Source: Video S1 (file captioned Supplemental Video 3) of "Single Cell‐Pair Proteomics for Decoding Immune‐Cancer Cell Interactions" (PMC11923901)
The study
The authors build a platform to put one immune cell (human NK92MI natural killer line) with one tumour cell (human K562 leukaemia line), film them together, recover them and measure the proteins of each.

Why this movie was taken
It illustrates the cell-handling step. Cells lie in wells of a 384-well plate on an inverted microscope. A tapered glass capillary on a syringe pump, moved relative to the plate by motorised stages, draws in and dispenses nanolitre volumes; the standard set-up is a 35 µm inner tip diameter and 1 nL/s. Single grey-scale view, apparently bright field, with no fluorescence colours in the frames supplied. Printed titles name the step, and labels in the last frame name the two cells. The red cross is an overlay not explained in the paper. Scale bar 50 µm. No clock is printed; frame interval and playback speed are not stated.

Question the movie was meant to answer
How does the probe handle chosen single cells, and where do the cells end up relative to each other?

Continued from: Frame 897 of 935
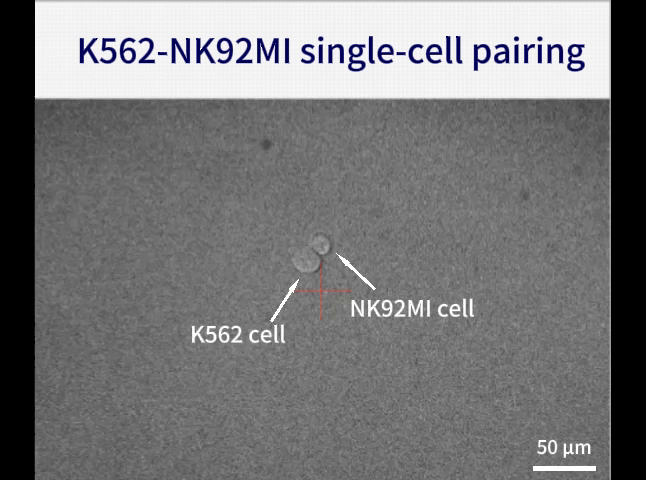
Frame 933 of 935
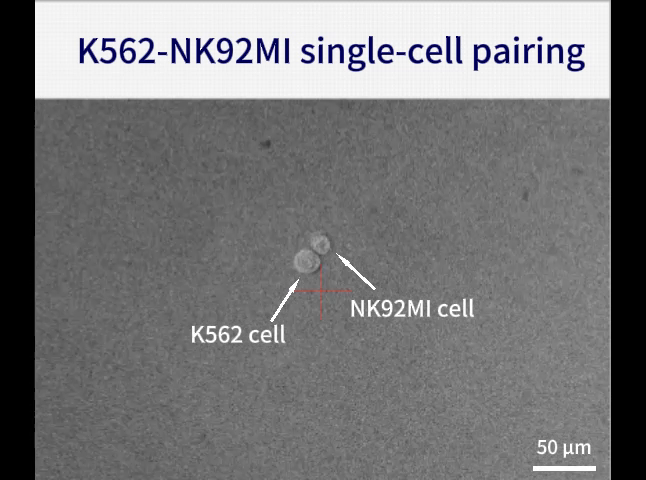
The K562 and NK92MI cells stay together as an isolated pair, with no measurable movement: their centres remain about 17–18 µm apart, close to the sum of their radii, so they touch or overlap slightly. With the capillary gone and no flow evident, resting cells would stay put anyway, so this stillness does not show that receptors or adhesion molecules hold them together.

The K562 cell shows a nearly complete round edge, about 21 µm across, clear within two frames and stable afterwards; the NK92MI cell is about 15–16 µm across. So quick a gain in detail is probably the picture settling after the abrupt change, though rapid rounding cannot be excluded.

Neither cell shows a flattened interface, obvious blebbing or swelling. The movie thus ends with a one-to-one encounter set up, but no synapse or killing shown. Identities rest on the labels, because neither cell was followed through the glass.

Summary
K562 leukaemia cells and NK92MI natural killer cells cling weakly to the well floor, so flow at a capillary mouth can move one without enzymes. No clock is shown, so times are frame numbers. The K562 cells rest singly at frame 1. A stage move brings the target under the tip (about 35–45), its edge is lost inside the mouth at about 67, and its place is empty by 215. Neighbours slid outward as the glass arrived and inward by up to about 17 µm as it left, then stopped. NK92MI cells, several in a touching chain, appear from 229. A stage move again brings one under the mouth (about 257–271); its edge fades by about 321, and it is gone by 401, with the chain still joined. After a cut, the capillary stands on bare floor (545–663). A cell-sized feature forms in its mouth (709–719) where the K562 outline is then drawn, and a second edge appears with the NK92MI outline by 737. With the glass lifted, two cells lie in contact from 895 to 933. NK cells kill K562 by contact in other work, but this movie shows neither synapse nor killing.

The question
Partly answered. The probe very probably takes one chosen cell at a time: each target's spot empties while the other visible cells remain (frames 1–215 for K562, 229–401 for NK92MI). The endpoint is clear: frames 895–933 show two cells, about 21 and 15–16 µm across, with centres 17–18 µm apart. They touch or overlap slightly, with no third cell in view. The handling between is only glimpsed. Cell-sized edges show in the mouth at each pick and before the K562 label, suggesting K562 arrived first, but neither cell was followed through the glass and cuts break the record. Identities therefore rest on titles and labels, while loading order, viability and firm adhesion remain unknown.

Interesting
1. Unpicked cells were swept by the moving tip (frames 119, 215, 401). Weak attachment is likely, but the cause of each shift is less certain. Repeated flow might alter signalling before pairing. Bead tracking would map the flow, and calcium imaging plus proteomics of swept, picked and untouched cells would test the response.

2. NK92MI cells formed a chain that slid together (frames 229–401). Contact is clear, adhesion uncertain. Clustering strengthens NK responses to IL-2 in other work (PMC5225448), so a lone cell may differ from clustered ones. Blocking LFA-1 or ICAM-1 under graded flow would test adhesion, and comparing proteomes and killing by lone and dispersed clustered cells would test cell state.

3. The K562 target was among the largest in view (frame 1), and the delivered one is similar, about 21 µm (frame 933). If operators favour large cells, G2 cells could be over-represented, raising protein content. One pick cannot show bias. Recording size and a FUCCI cell-cycle reporter across many picked and unpicked cells would test it.

